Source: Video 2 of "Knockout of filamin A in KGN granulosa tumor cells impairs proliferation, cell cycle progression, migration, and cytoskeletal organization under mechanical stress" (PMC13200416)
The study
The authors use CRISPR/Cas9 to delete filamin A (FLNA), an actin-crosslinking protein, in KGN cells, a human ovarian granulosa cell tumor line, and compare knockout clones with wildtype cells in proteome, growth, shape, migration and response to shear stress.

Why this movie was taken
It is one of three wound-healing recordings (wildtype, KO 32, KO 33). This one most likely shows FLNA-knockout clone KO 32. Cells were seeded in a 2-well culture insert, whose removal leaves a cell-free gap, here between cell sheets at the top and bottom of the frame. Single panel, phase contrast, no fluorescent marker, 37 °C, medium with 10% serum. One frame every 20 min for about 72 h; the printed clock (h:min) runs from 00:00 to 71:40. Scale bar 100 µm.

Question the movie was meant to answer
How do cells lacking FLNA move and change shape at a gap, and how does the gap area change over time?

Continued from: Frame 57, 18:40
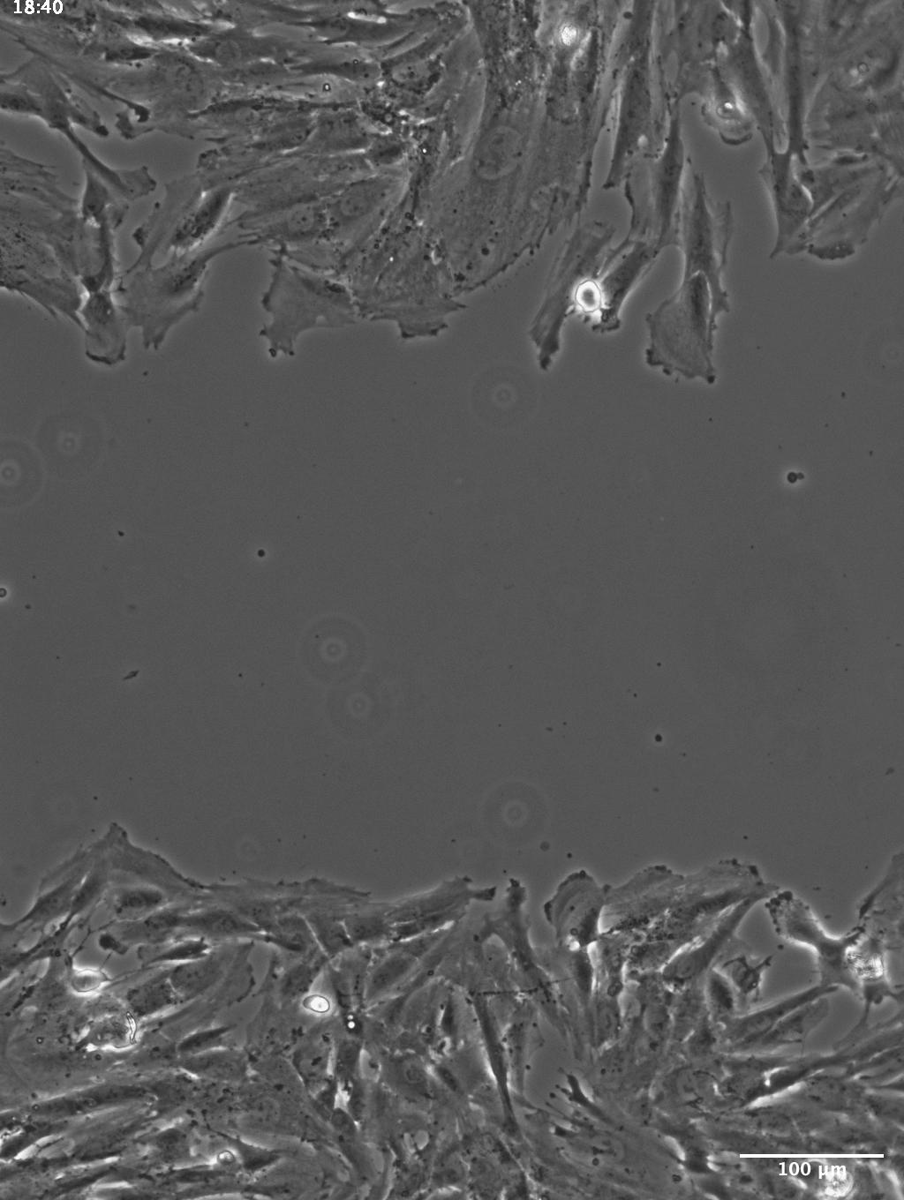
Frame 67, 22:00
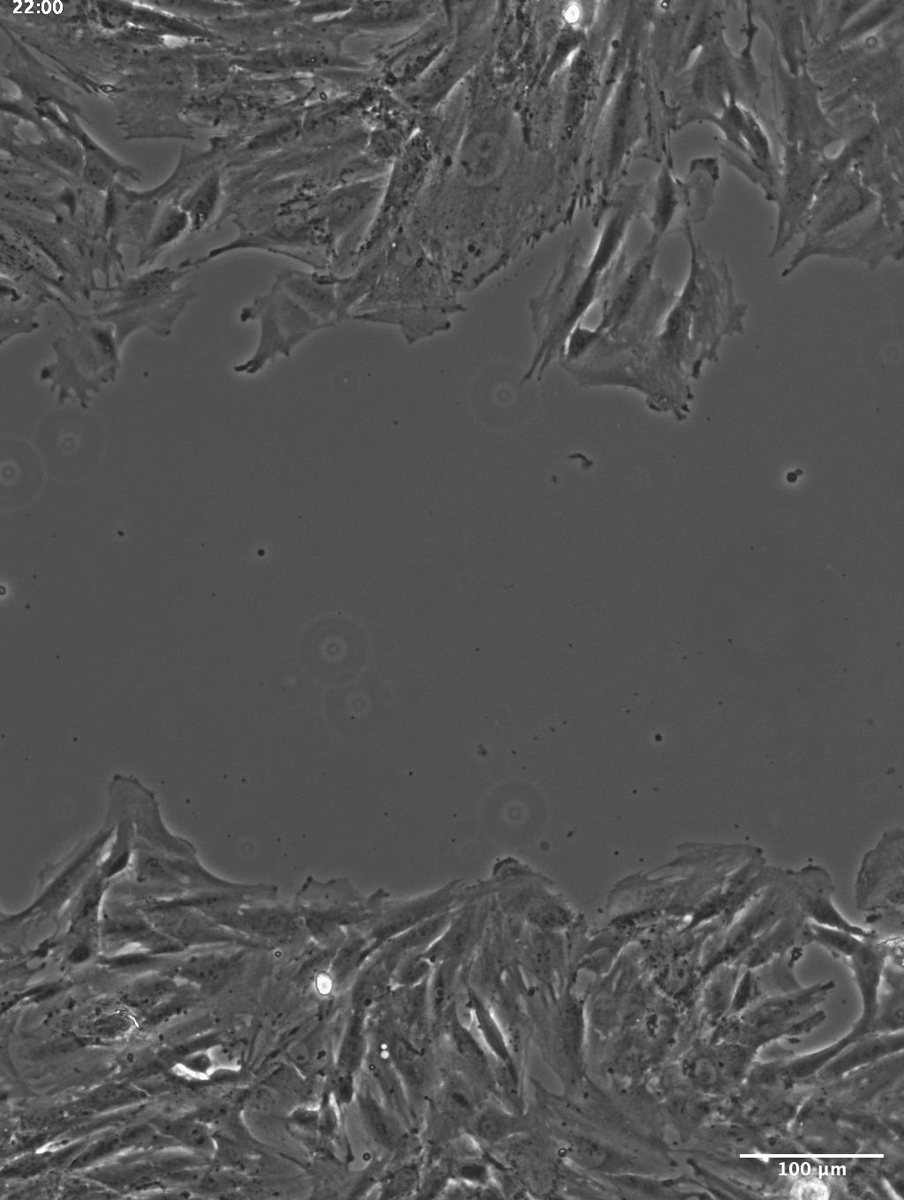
Both fronts are advancing again, because the border cells have recovered from rounding and are anchoring new lamellae. The rounded cell on the upper border became an irregular bright mass by 19:20 and flattened by 19:40. This fits mitosis and cytokinesis, though two separate daughters are hard to trace. By 21:00 a lamella had spread between the neighbouring crawlers, and by 22:00 their separate tips formed one front about 25 µm further on. Any traction lost to rounding was therefore brief.

In the lower sheet, the ruffled border cell moved sideways, met its neighbour by 20:20 and closed the break, then ruffled toward the gap. Another cell group pushed a pointed lamella roughly 30 µm forward and now pulls the edge beside it into a concave arc, suggesting tension between anchored points.

The two-fanned cell did not fill its pocket: it narrowed, and slender cells now frame a rounded opening. The upper broad lamella stayed nearly still, so a few leading groups drive the closure.

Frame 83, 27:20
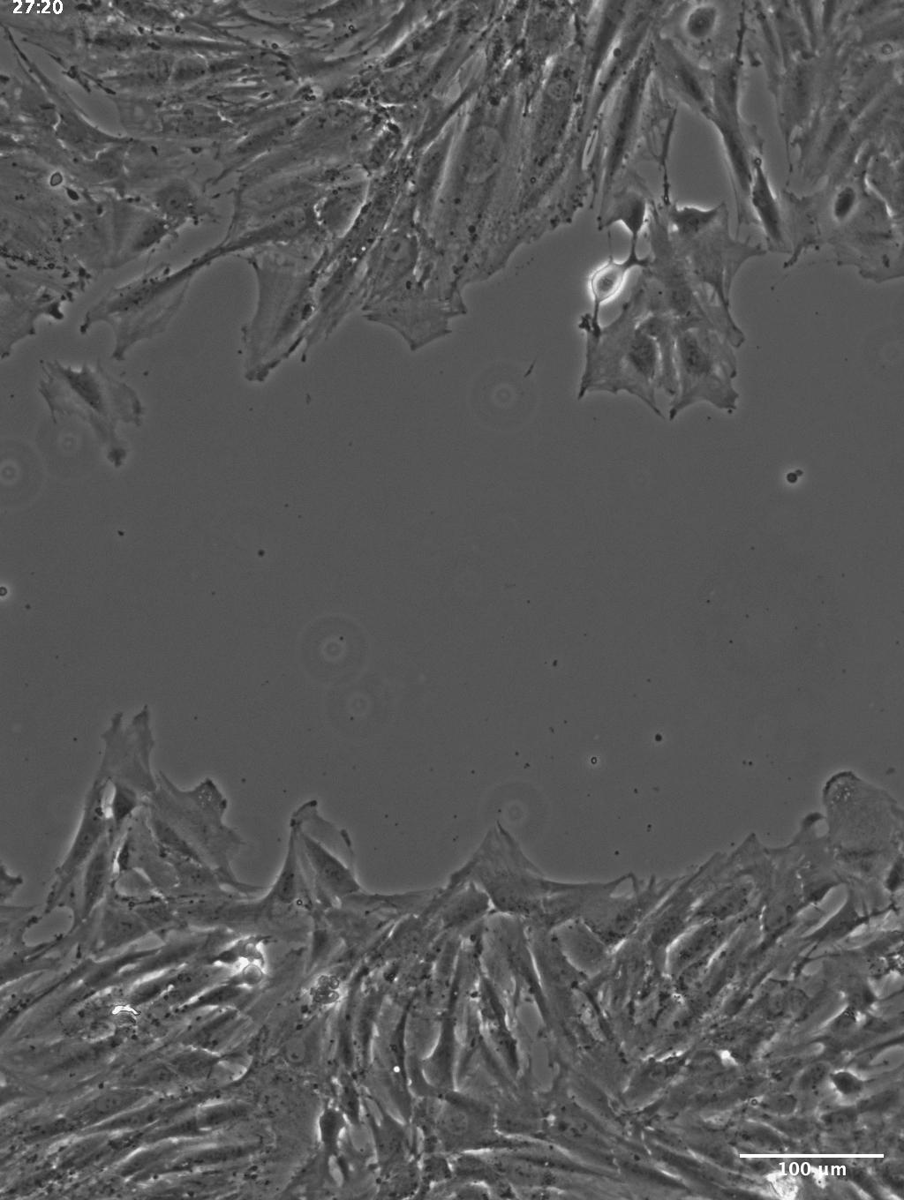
The lower sheet now makes most of the gain, because several of its border cells turn toward the gap and act as leaders. The pointed group advances about 45 µm, a new tip emerges beside it after 23:40 and gains about 50 µm, and a broad, rounded lamella farther along gains roughly 35 µm. Between two anchored points, cells throw ragged lamellae sideways, bridge the notch by 24:40 and hold a smooth concave edge, consistent with actomyosin tension. Deeper cells fill most of the rounded opening, and two bright bodies at 25:40 flatten by 26:20, probably daughters.

In the upper sheet, one border cell breaks free by 25:40 and crawls on alone, about 40 µm in total, so it polarizes without neighbours and cell-cell adhesion is weak there. The earlier crawling group stalls: a hole opens behind it, and a flank cell rounds up on thin retraction fibres, perhaps entering mitosis. Leadership therefore changes between groups rather than staying with one.

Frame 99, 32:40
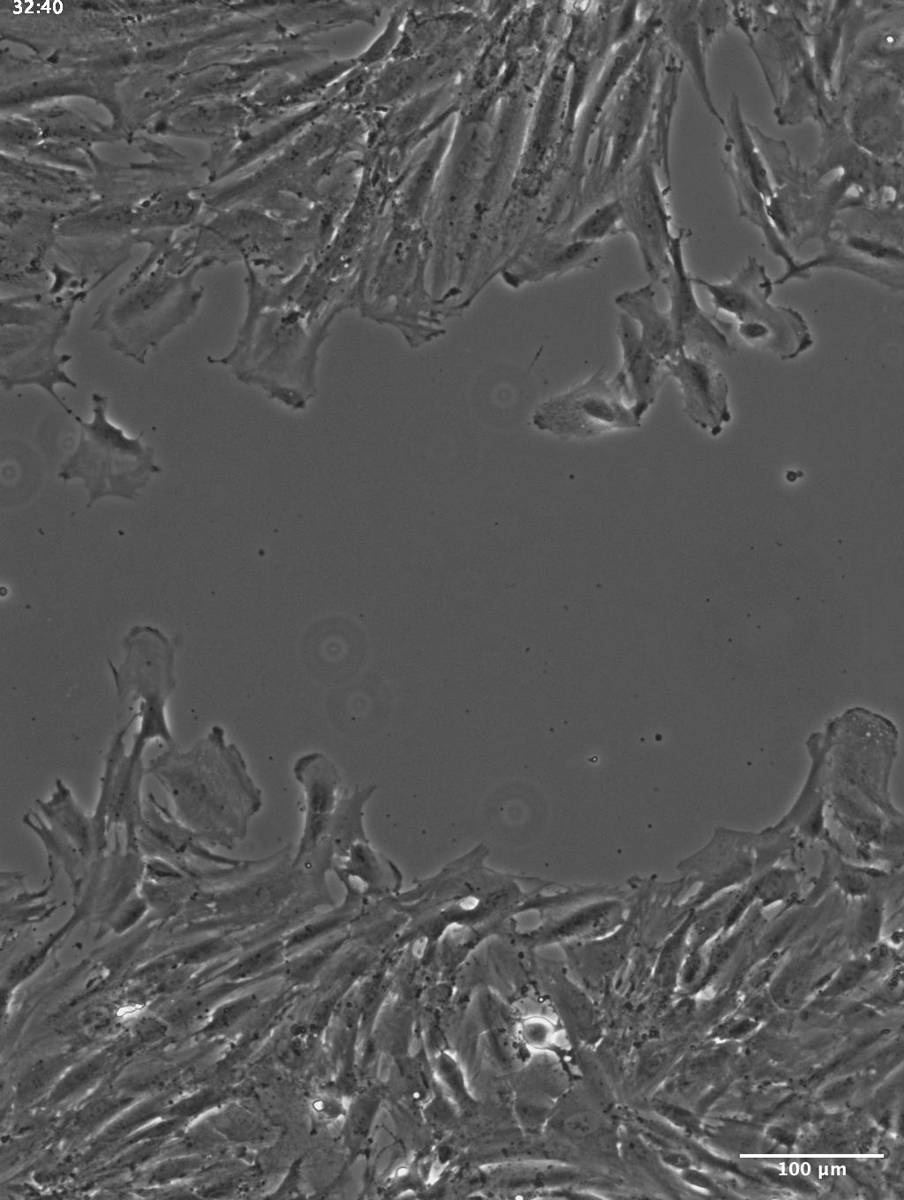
The lower sheet still leads closure, because a few border groups extend while the edge between them stalls. The pointed group advances about 55-60 µm, and its front cell now has a broad lamella on a narrow neck. The rounded lamella farther along gains roughly 45 µm. The central pointed cell instead falls back about 15 µm, so its anchorage was temporary.

At the third tip, a cell contracts into a bright, irregular mass by 30:00, leaving strands, then respreads by 31:00. By 31:40 two slender cells stand there, one about 35 µm ahead of its 27:20 front. Because two cells were present before, division is possible but unproven.

In the upper sheet, the lone cell keeps crawling, now about 90 µm from the lower leader. The crawling group gains little, probably because three of its cells divide in turn. The rounded flank cell is a bright pair by 27:40 and two flattened cells by about 28:20-28:40. A front cell contracts at 28:20 and is probably two daughters by 29:00. A third is a sphere at 30:00 and two ruffling daughters by 31:00-31:40. As rounding cells shrink onto thin retraction fibres, the group loosens into separate cells, so division as well as weak cohesion likely opens it.

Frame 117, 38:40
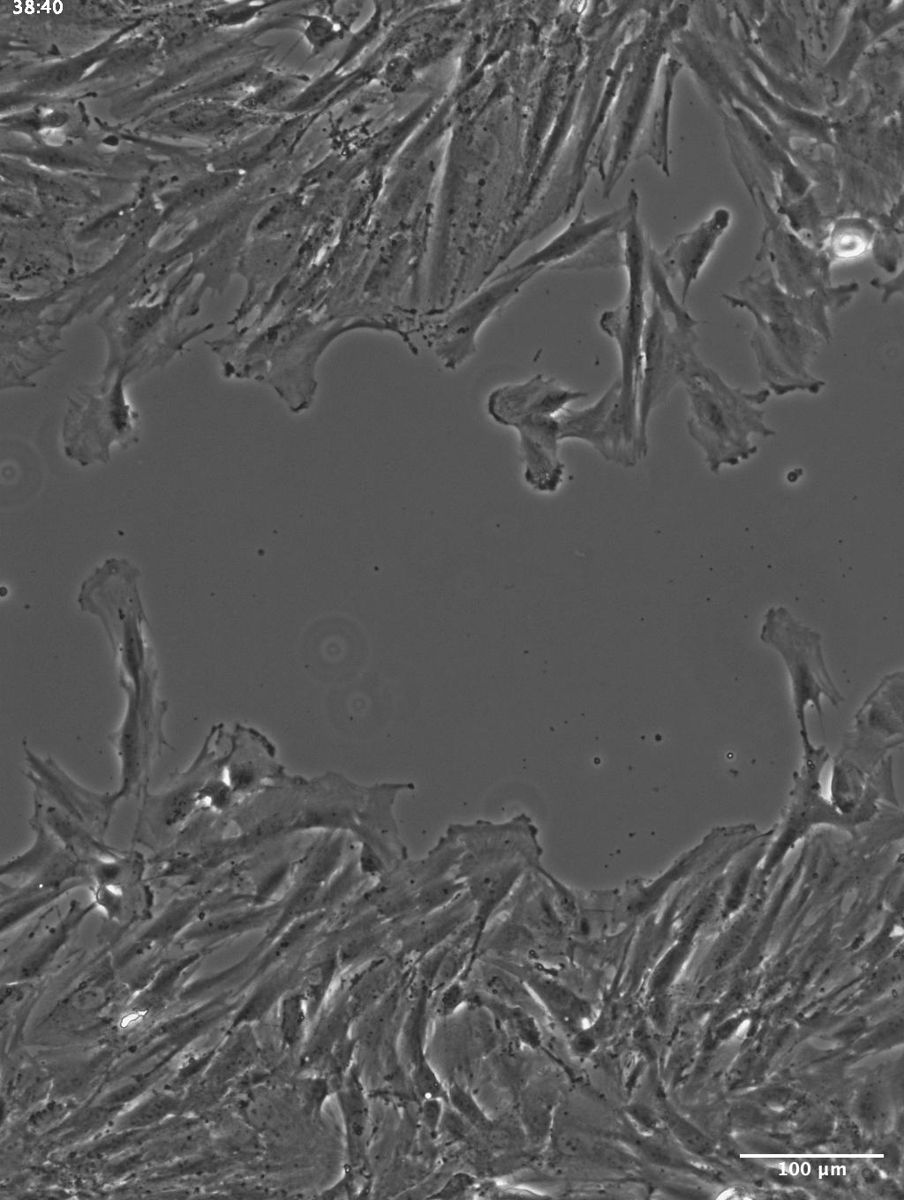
A few leaders still reach farthest, but the broad fronts now move too: each sheet gains about 20 µm on average in six hours. In the lower sheet, the pointed group stretches into a narrow file and gains about 45 µm. At the file's base a cell is a sphere by 37:00 and probably two daughters by 38:20, a rounding that may weaken the file's hold on the sheet. At the far flank, a new cell emerges beside the rounded lamella by about 34:40. Its fan, on a thin neck, now lies roughly 70 µm beyond the 32:40 front, so protrusion outpaces rear release.

The third tip lost ground, leaning sideways and merging with its neighbours into a smoother edge. The broad, flat cell beside it held its lamella until 36:40, contracted into a bright mass by 37:40 and was ruffling again by 38:40. Division is plausible, but contraction and respreading would look similar.

The lone upper cell stopped and fell back about 25 µm, and a cell from its sheet now touches it; polarity alone did not keep it moving. The crawling group recovers, gaining about 40 µm after two more of its cells round up (33:20 and 33:40), one becoming a clear bright pair by 34:00. It trails thin strands, again suggesting weak cohesion.

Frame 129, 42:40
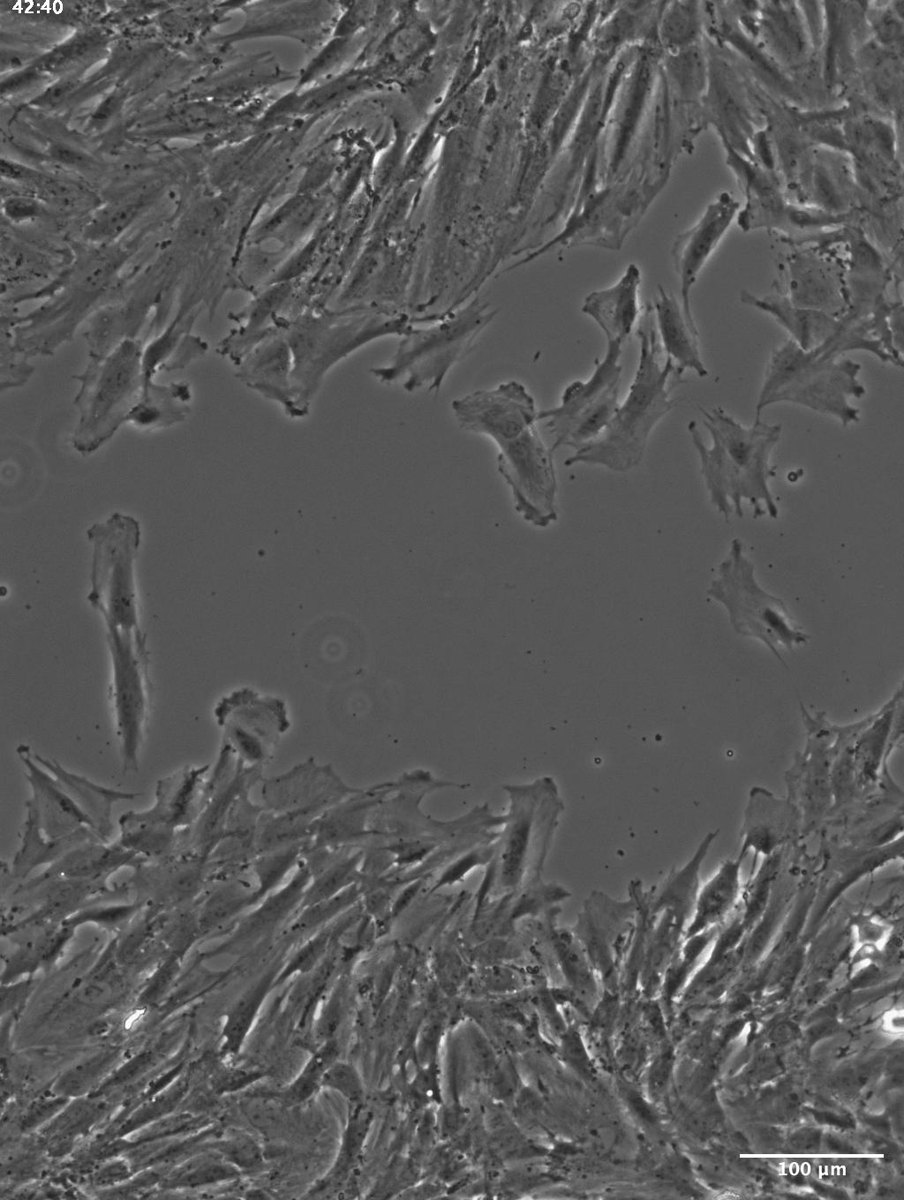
The leaders now break away, because their rears finally release while the cells behind lag. In the lower sheet, the narrow file drops its basal attachment and crawls on as a tandem pair, gaining about 30 µm. The fan on the thin neck stretches that tether into a fibre, which parts after 42:00. The freed cell lies about 45 µm ahead, less than 20 µm from an upper crawler. Rear detachment had only been lagging, so these cells can complete the crawling cycle. The upper crawling group also pulls in its long tails and becomes a loose island, again suggesting weak cohesion. Closure is thus nearing first contact through scattered cells, with wide bare areas left between them.

Division continues at both fronts. The upper cell nearest the file is a sphere at 39:20, ruffles by 40:00 and leaves two probable daughters facing the gap by 41:20-42:00. In the lower sheet, two bright cells, round or paired at 39:20-40:00, become slender spindles, and small tips later emerge nearby.

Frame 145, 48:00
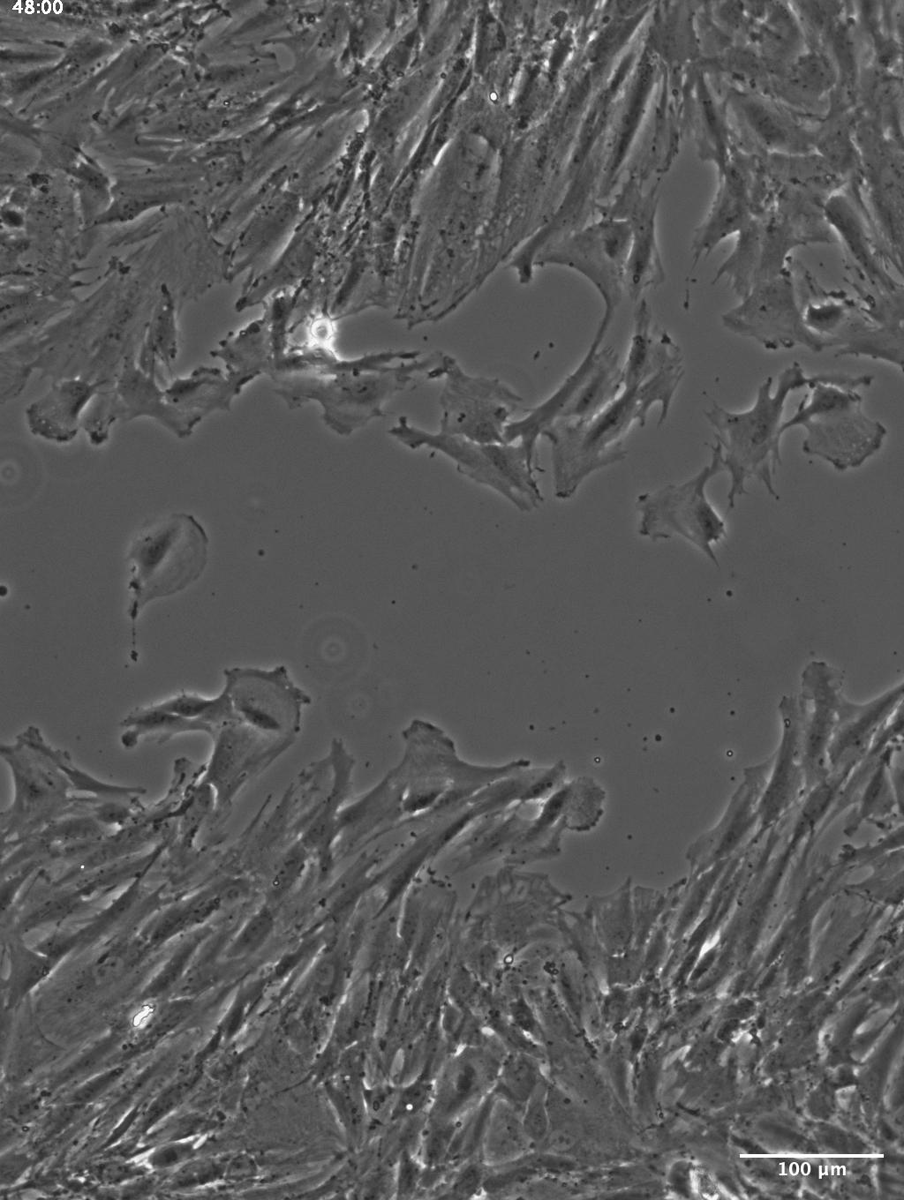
The cells spend this interval dividing and reconnecting more than advancing. In the tandem pair, the rear cell is a sphere by 43:40, linked to its partner by a thin strand, and two bodies by 44:20. Its progeny flatten near the lower border and, by 47:00, contact the fan cell. The front cell keeps a tail but gains almost nothing and its fan turns sideways, so division probably ended the pair's shared traction. At the third tip, a cell becomes a bright pair by 43:40, and a ruffled lamella respreads within 40 min.

The freed cell meets an upper crawler by about 44:20 and then slides past it without letting go, crawling about 75 µm in all: cells from opposite sheets now touch, though the gap stays open.

The upper front barely moves. Its loose island rejoins the sheet through long, curved cells framing a bare pocket, so its separation was reversible, and weak cohesion alone is too simple an explanation. In the lower sheet, some border cells still push 15-35 µm ahead.

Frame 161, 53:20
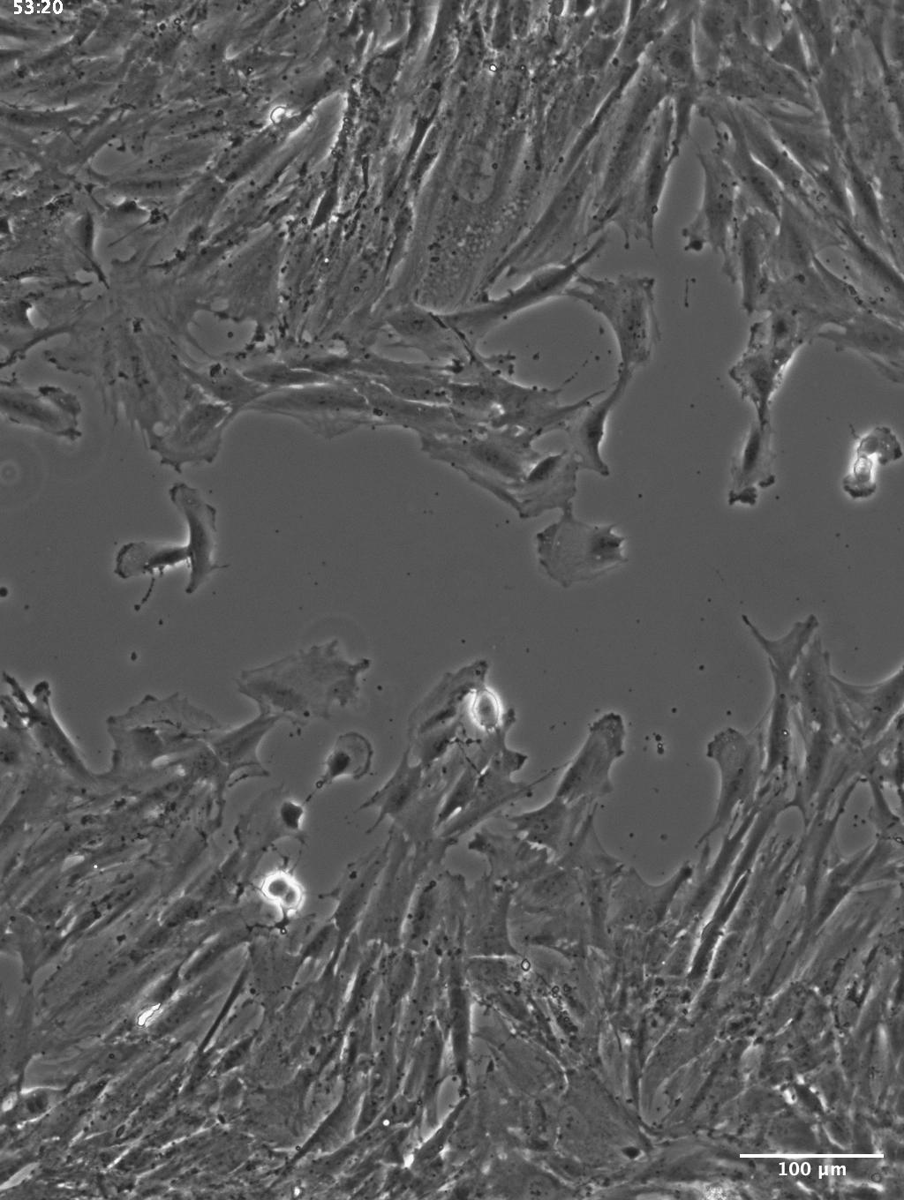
Division now dominates among the most advanced cells, while the lower sheet still gains ground. The front cell of the former tandem pair, alone in the gap, loses its fan, is a sphere by 51:20 and two joined slender bodies by 52:20, probably daughters. At least three upper cells also appear to divide. At the tip of the central group a bright pair forms by 51:20; one crawler is a pair by 51:40 and soon lengthens; its neighbour is a sphere at 52:20 and two bodies by 53:20. Isolation from neighbours therefore does not stop cycling.

The contact between opposite sheets did not last, but another replaced it. The freed lower cell pulls its last thread off the upper crawler by about 50:00, moves about 75 µm along the gap and touches the central upper group by 53:20; contact-induced repolarization is possible.

In the lower sheet, the central lamella and the third tip advance about 40-50 µm. A cell rounding between leaders leaves a notch, and its probable daughters crawl apart on a strand, so division can temporarily open the border. A sphere now sits on the central leader.

